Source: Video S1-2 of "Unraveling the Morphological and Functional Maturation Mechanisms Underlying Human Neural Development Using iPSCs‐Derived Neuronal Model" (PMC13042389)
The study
The authors make human induced pluripotent stem cells (hiPSCs) from urine-derived epithelial cells of healthy donors, culture them in a mix of small molecules and proteins (SMP) meant to drive them towards neurons, and study how the cells' shape and electrical function develop.

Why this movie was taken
It follows living hiPSCs during the first hours after plating in SMP medium, which contains 10 small molecules (among them the ROCK inhibitor Y27632, forskolin and db-cAMP) and 4 proteins. A companion movie, Video S1-1, shows the vehicle control (neurobasal/B-27 with 0.1% DMSO). Single panel, greyscale, apparently phase contrast, with no fluorescent marker mentioned. One image every 3 min for 4 h at 37 °C and 5% CO₂; the clock reads hours:minutes:seconds, from 00:40:00 in the first usable frame to 04:01:00 in the last. Scale bar 50 µm. A white arrow added by the authors marks one example cell.

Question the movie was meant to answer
What happens to the shape of the cells, if anything, during the first 4 hours in SMP medium?

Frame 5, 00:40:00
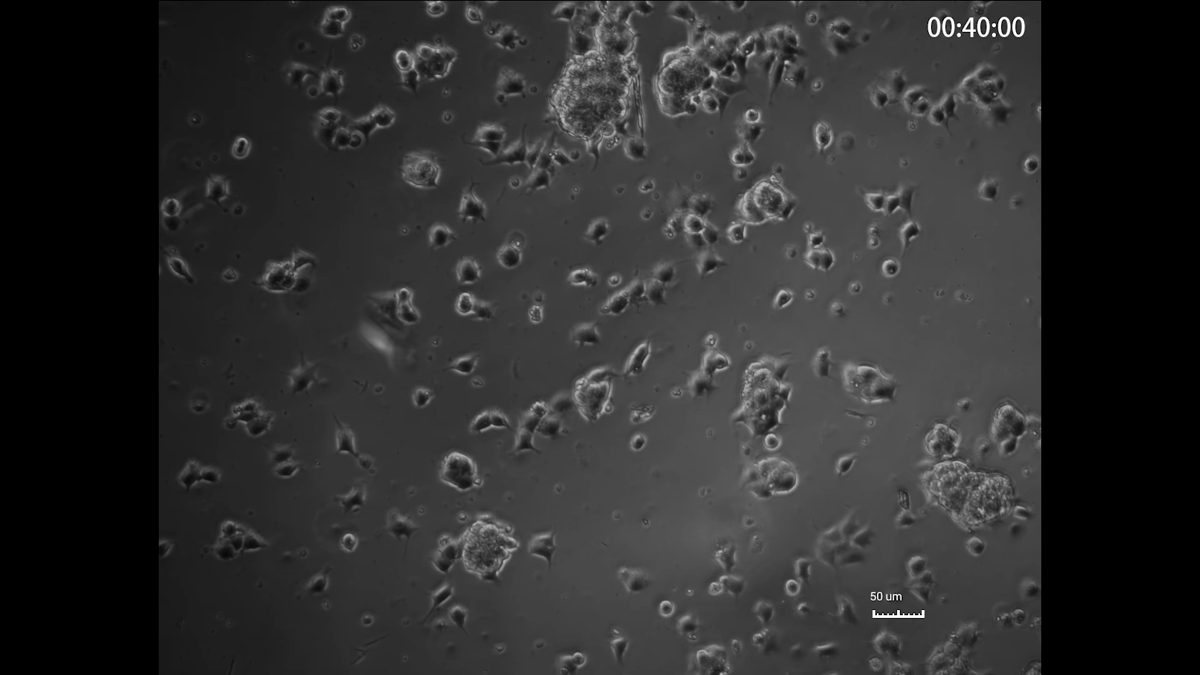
Human iPSCs are epithelial-like cells that normally grow in tight colonies, held together by E-cadherin junctions and anchored to matrix by integrins. Separating them is known to drive RhoA/ROCK-dependent actomyosin contraction, causing blebbing and often death. In SMP medium, Y27632 should relieve that contraction, while forskolin (through adenylyl cyclase) and db-cAMP should raise cAMP signalling, which can further restrain RhoA. The experiment asks whether this mix reshapes the cells within hours. That is fast enough for actin and microtubules to reorganise, but probably too soon for a full change to neuronal identity, so a process here need not be an axon or dendrite.

At 40 minutes the population is partway through attaching and spreading. Some single cells are still round with bright phase halos, so they are thick and weakly spread, and some may be dying. Many others look flatter and darker and have already put out short, tapered points, making them angular, spindle-shaped or star-shaped; a few carry a longer, thin process. Cells also remain in small chains and in thick, compact aggregates, where cell–cell adhesion apparently still dominates, although cells at some aggregate edges extend points onto the substrate. Protrusion has therefore begun, but most processes are no longer than about a cell body. One frame cannot show whether SMP caused them; that needs the vehicle movie.

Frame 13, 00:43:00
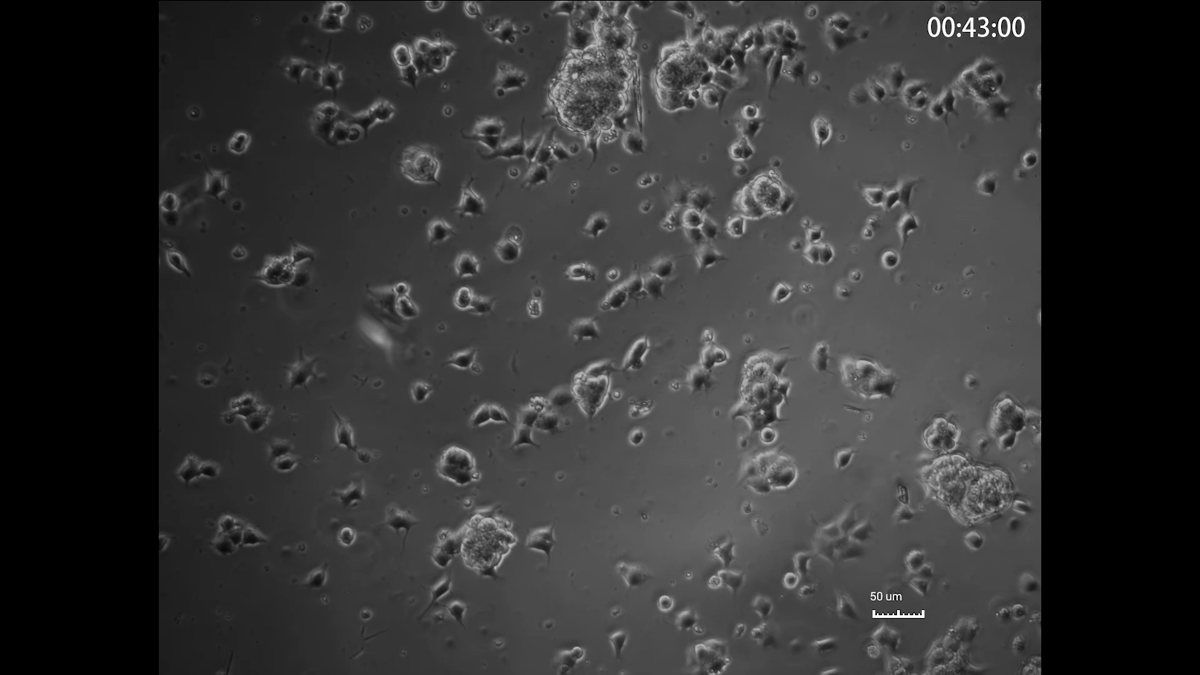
The attached cells continue to probe and grip the substrate at their margins while their bodies stay put, so three minutes brings only fine, local change. A few margins look more pointed: a single cell below the large aggregates has a clearer tapered foot, a neighbouring flat cell has sharper corners, and a star-shaped cell near the lower left aggregate shows a longer thin tail. Actin-driven protrusion can extend a tip by several micrometres in this time, probably stabilised by new integrin adhesions and made easier by low ROCK-dependent contraction. The focus is also slightly sharper, however, which reveals thin tips that may already have been there, so I would not take a growth rate from this pair.

The round, phase-bright cells mostly remain round, and the aggregates keep their compact outlines. Spreading is therefore uneven between cells, and cell–cell cohesion is not visibly loosening on this timescale.

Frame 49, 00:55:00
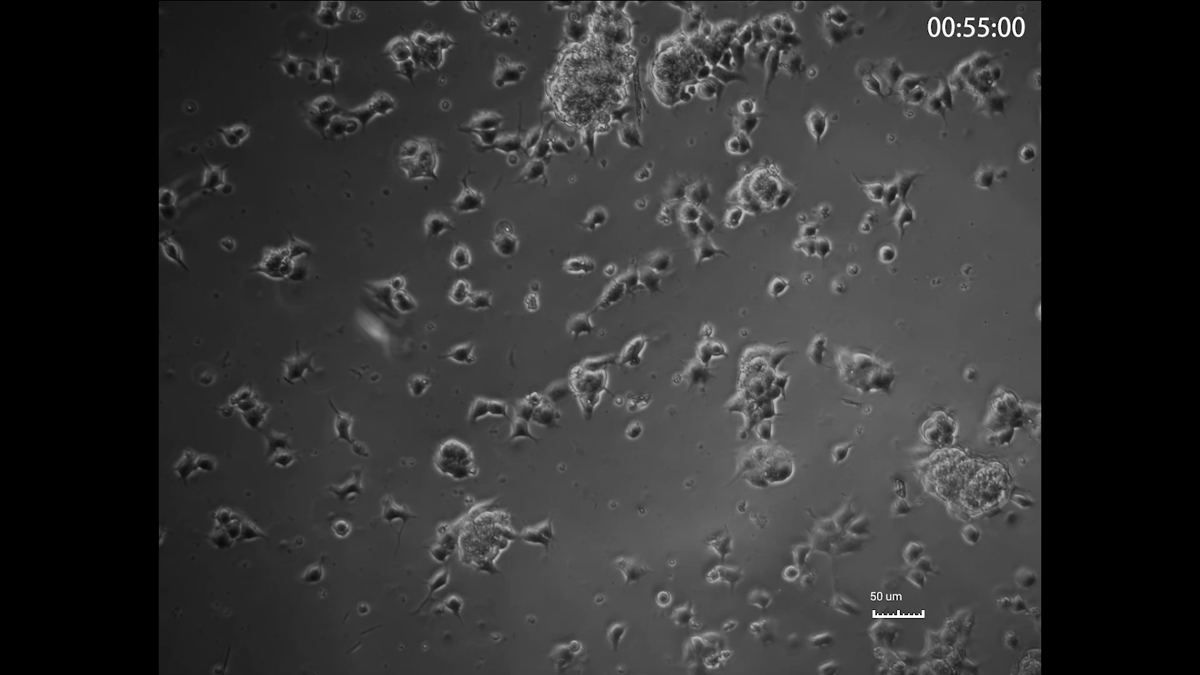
The attached cells are now lengthening their protrusions while their bodies stay almost still, and this builds up over several frames, so it is more convincing than the earlier three-minute change. A star-shaped cell below the central cluster extends a sharper, longer point sideways. Beside the lower left aggregate, a flat cell draws out into several tapered arms. In the middle of the field, the end cell of a short chain and a separate flat cell become joined by a thin bridge, first clear at about 00:49 and still present at 00:55.

Actin polymerisation probably drives these tips and new integrin adhesions hold them, with microtubules perhaps entering the longer ones. Low ROCK activity would favour this by limiting retraction. The bridge shows contact, but not a synapse or even a stable junction.

Some rounded cells become more angular, but others stay round and phase-bright. The large aggregates remain compact, with pointed protrusions confined to their edges.

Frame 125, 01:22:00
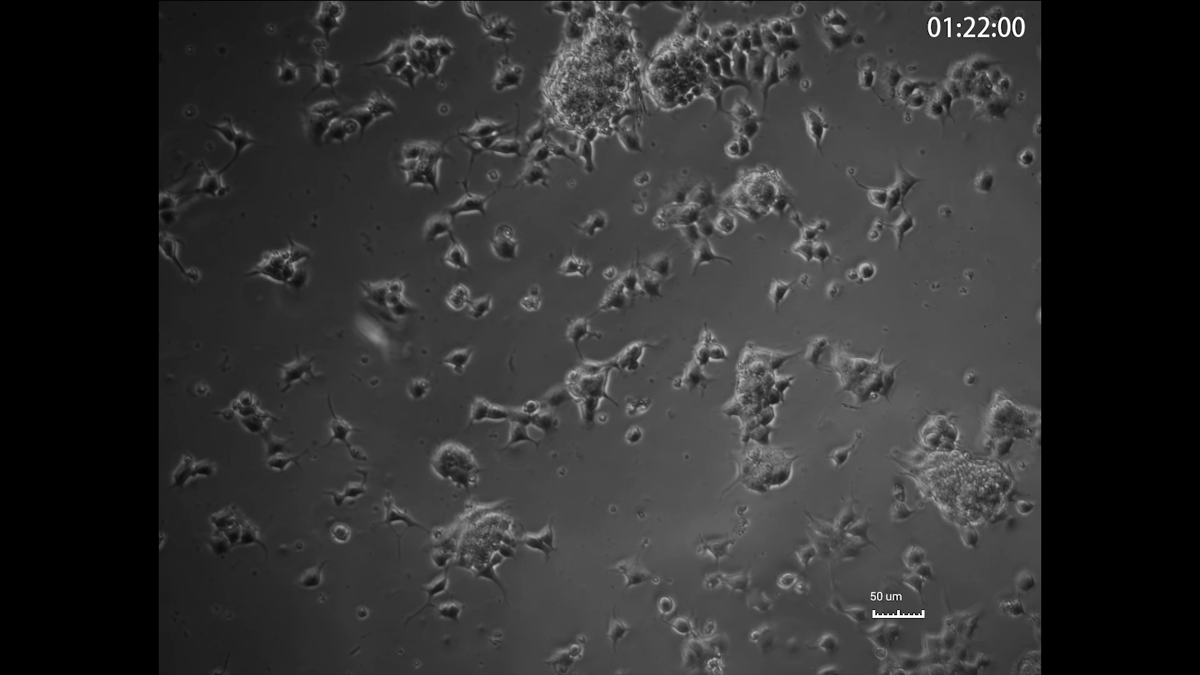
The spreading cells are now turning short points into longer processes, and some of these reach neighbours. Near the middle of the field, the star-shaped cell below the short chain sends a thin process down to the cluster beneath it, visible from about 01:04 and still present at 01:22. Other cells to the right of the central clusters and at the upper left also lengthen, one carrying a thin process with a small swelling at its tip. Some rounded cells flatten into angular shapes, so the population keeps recruiting late spreaders, though several stay round.

Aggregates spread and meet. The cell-free gap between the two large top masses, still about 15 µm wide at 00:55, has nearly closed by 01:22, and edge cells of the right one fan out into a row of tapered cells. The two lobes of the lower right aggregate close their cleft into one mass. Cell–cell adhesion probably persists while low ROCK activity lets edge cells protrude; ordinary adhesion to the matrix could contribute too. The contacts are physical, and their function cannot be read here.

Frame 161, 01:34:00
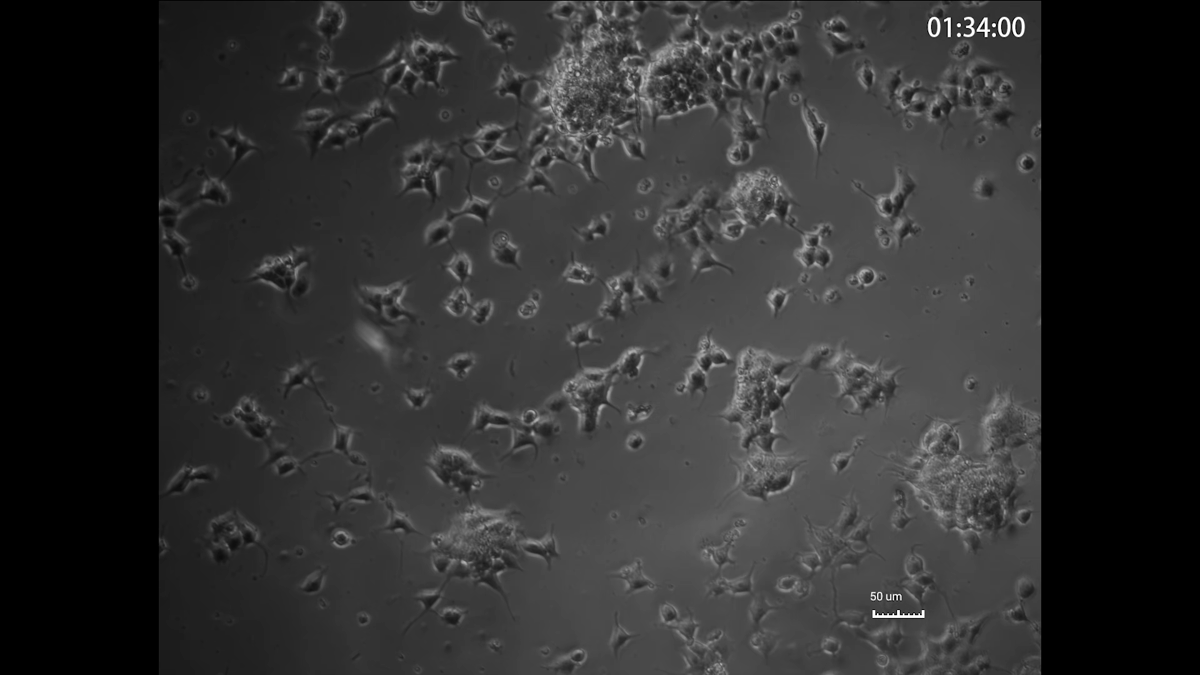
The cells are still spreading and drawing out their edges, and the smaller aggregates now join in. The compact mound above the lower left aggregate changes from a smooth dome to a flatter shape with tapered corners, so its cells are probably gaining matrix adhesion without losing cohesion. On the left, a star-shaped cell sends a thin process to the cell below it, and in the middle of the field a compact cell that was still separate at 01:31 is now joined by a thin process to the neighbouring cluster. Near the top right aggregate, a single cell stretches into a longer spindle, and a small rounded cell left of centre becomes pointed. The two large top masses now abut along a seam.

Growth is not one-way: in the upper right group, side arms shorten and the bodies become more compact. Protrusions therefore remain dynamic despite the expected ROCK inhibition. Several single cells stay round.

Most of this change appears between the images marked 01:31 and 01:34, which differ about as much as images 15 minutes apart elsewhere. Some recording is therefore probably missing, and I would not read this as a sudden burst of growth.

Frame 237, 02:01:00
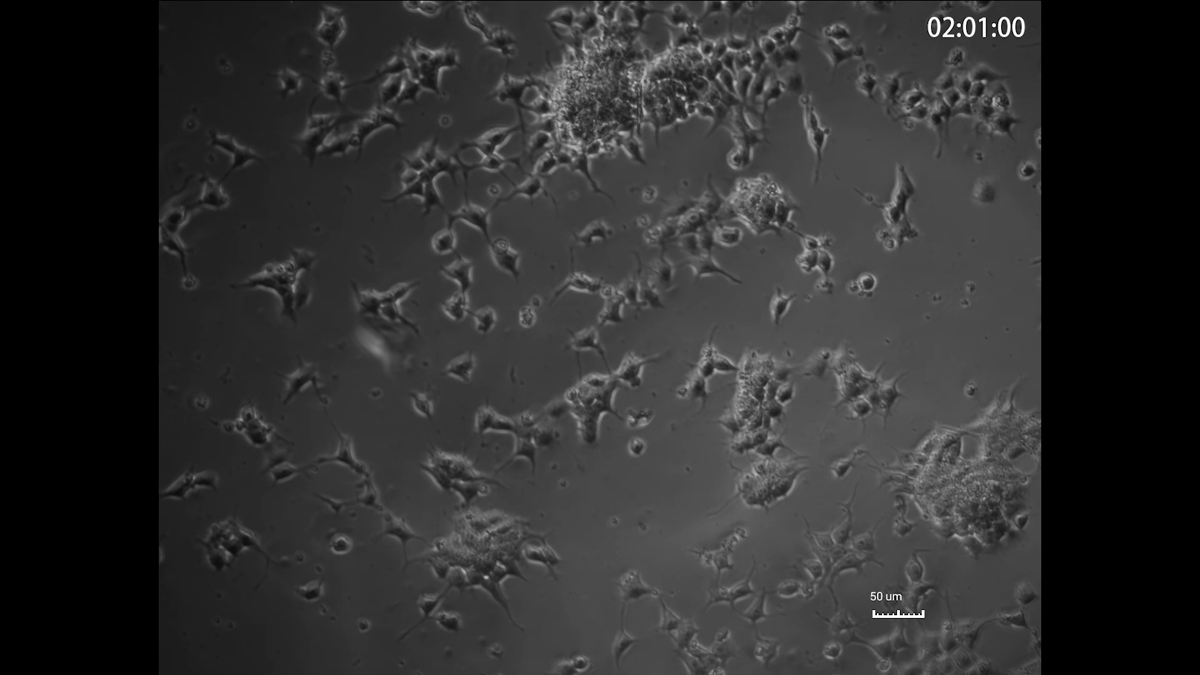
The cells are moving from isolated spreading towards a physically linked network. In the middle of the field, the compact cell draws closer to the cluster it contacted by 01:34, its link shortening, while a tail grows from its opposite side from about 01:37. The star-shaped cell beneath adds a second process to the cluster below by about 01:46. To the right, a spread cell lengthens its trailing process, and a star-shaped cell to the upper left reaches a partly rounded neighbour below by 02:01. Bodies also shift: at the lower left, separate cells line up into a chain. Tip growth with held contacts suggests that actin protrusion is being stabilised by adhesion and probably by microtubules, though neither is visible.

Aggregates spread further without dispersing. The lower right one broadens and its upper lobe merges more fully, while cells at the margin of the top pair fan out. Its cells probably trade height for matrix contact while keeping cell–cell adhesion.

The response remains uneven. Left of centre, one cell that was oval at 01:34 has rounded up while keeping its thin threads, which could mean retraction or entry into mitosis. Contact alone does not show neuronal identity or signalling.

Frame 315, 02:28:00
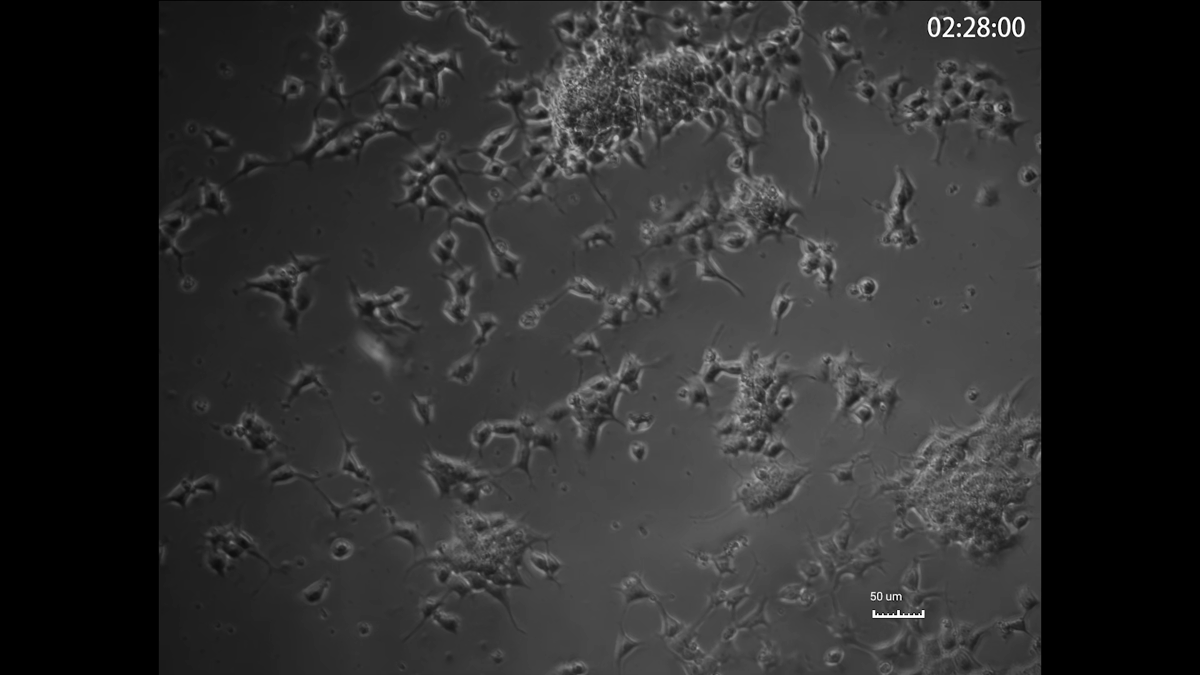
One cell divides while the cells around it keep rearranging their contacts. Left of centre, the cell that had rounded by 02:01 lengthens at about 02:10 and is two small adjoining bodies by 02:13, still paired at 02:28. Its thread to the cell below persists throughout, so a cell can divide without dropping all its links. Nearby, a cell leaves the short chain above it and links to the pointed cell below, with a thin bridge clear by 02:19. The compact cell's tail reaches a granular, still-rounded body by about 02:22. At the upper left, an elongated cell contacts the neighbouring cluster by 02:28.

Tip advance differs between processes. The trailing process of the middle cluster's spread cell advances about 8 µm in 27 minutes, as expected of slow actin-driven growth. The process below the top aggregate mainly straightens and stays just under 50 µm long; a speck drifting past its tip briefly makes it look longer. Where linked cells draw into a straighter line, as below the upper left cluster, the bridge may be under tension, so residual contractility is likely despite Y27632.

The lower right aggregate broadens and fills its remaining gap, still cohesive. A few isolated cells stay round.

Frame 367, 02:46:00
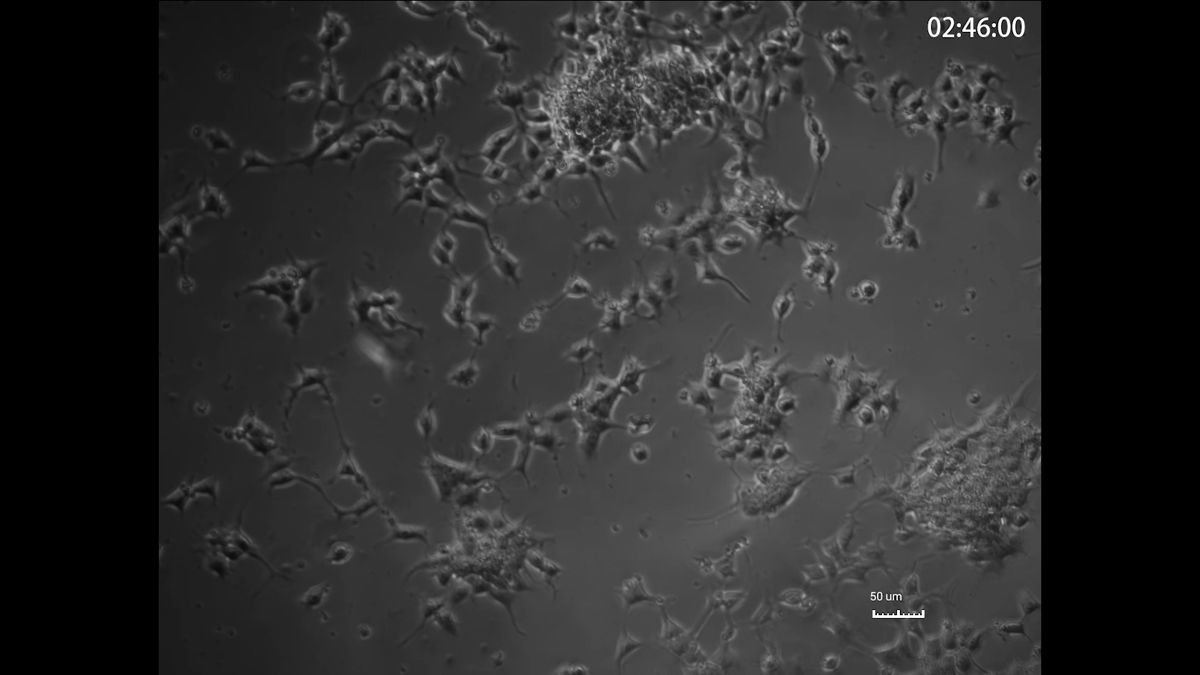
The cells are consolidating their linked network, with growth increasingly ending in contact rather than free tips. At the lower left, the cells of the chain thicken and extend their thin bridges, a pair sends a thread down to the cluster below, and a formerly isolated cell elongates until it meets the mound below. The spindle below the top aggregate lengthens its tail by about 10 µm while an edge cell of the neighbouring cluster extends a point towards it, and the two meet by 02:46. Growth from both partners therefore closes some gaps.

Advance differs between tips. The upper right cluster's process and the middle cluster's trailing process each advance by less than 10 µm, whereas the process beneath the top aggregate has not lengthened since 02:28 and does not retract. Adhesion probably holds it while net actin and microtubule advance stalls.

Left of centre, the cell that left its chain rejoins it by about 02:37, keeping a thin bridge to the lower cell, whose body becomes more compact. This strengthens the case for reversible contacts and residual contractility. The two daughters of the divided cell stay side by side. The lower right aggregate stays cohesive, and the seam between the two top masses is no longer distinct. None of this establishes neuronal identity.

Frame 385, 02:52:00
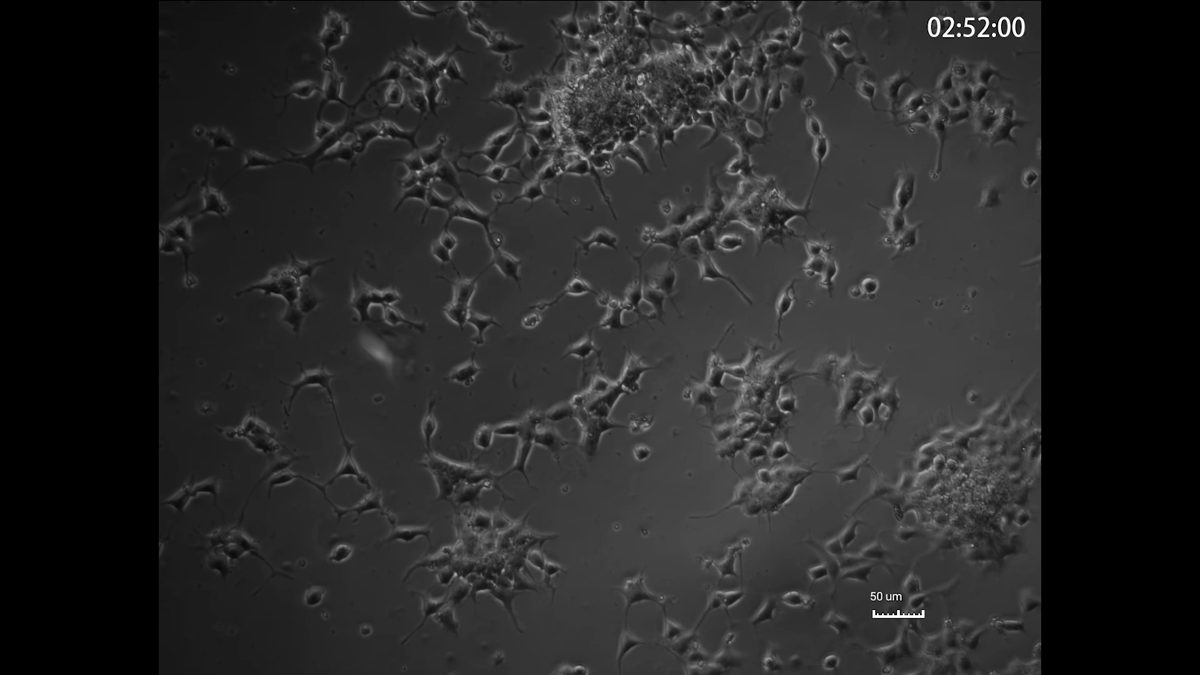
The cells mostly hold the network they have built, with little net change in six minutes. The thin processes keep their contacts through the lower left chain, between the spindle below the top aggregate and its neighbouring cluster, and between the small mound and the star-shaped cell beside the lower right aggregate. The long process beneath the top aggregate remains stalled without retracting. Matrix and cell–cell adhesions are probably balancing residual contractile tension, so the links outlast the growth that made them.

The largest apparent change, in the lower right aggregate, comes mainly from a focus shift between 02:46 and 02:49, not from sudden remodelling. The new plane does reveal its organisation: distinct rounded or polygonal cells and tapered edge cells surround a densely packed, granular core. Its margin has spread while its centre probably remains multilayered. Those inner cells may have less access to matrix, which would help explain why they lag in shape change.

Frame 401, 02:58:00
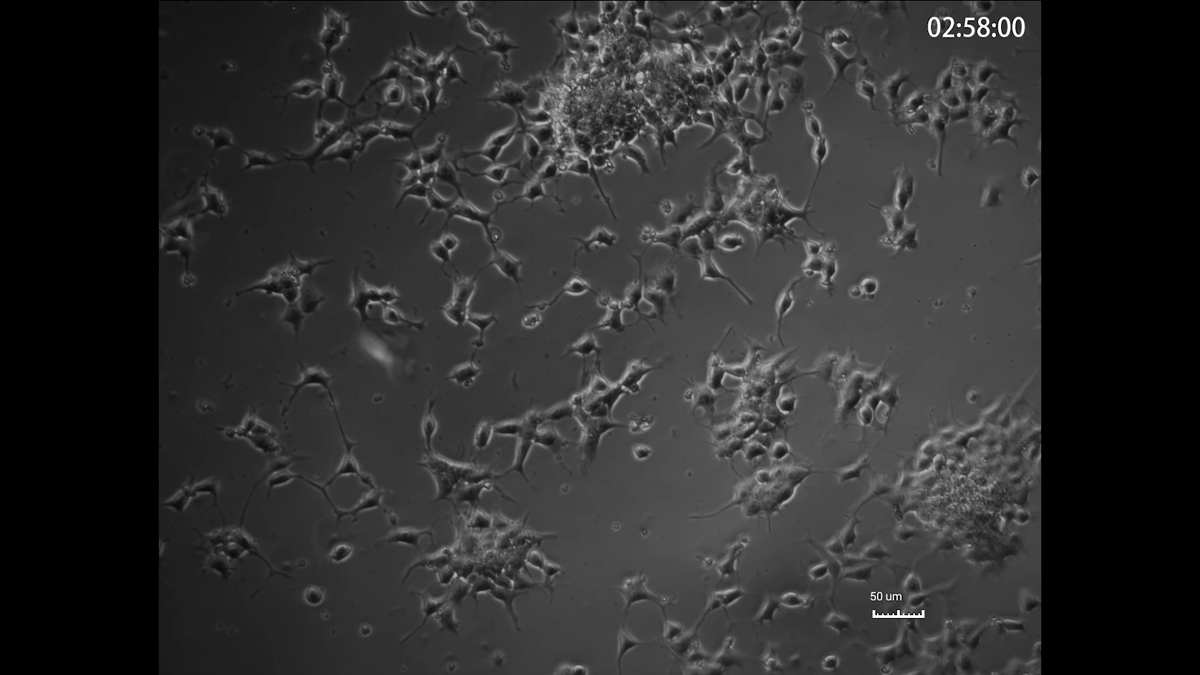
The linked cells stay near a mechanical standstill, with adhesion probably balancing residual pull. The spindle below the top aggregate keeps its process anchored on the neighbouring cluster, and the lower left chain keeps its thin bridges. The long process beneath the top aggregate has held its length for about 30 minutes since 02:28. A free tip held that long without retracting suggests firm attachment, probably with microtubules supporting the shaft, although neither is visible here.

Small adjustments continue at cell margins. Near the bottom, two neighbouring cells draw together and appear to touch. At the left end of the central chain, a compact cell becomes more oval and turns, with its contact to the chain looking thinner. These fit reversible adhesion, but a slight focus change also sharpens edges, so I would treat them as tentative. The large aggregates remain cohesive, and some isolated cells are still round.

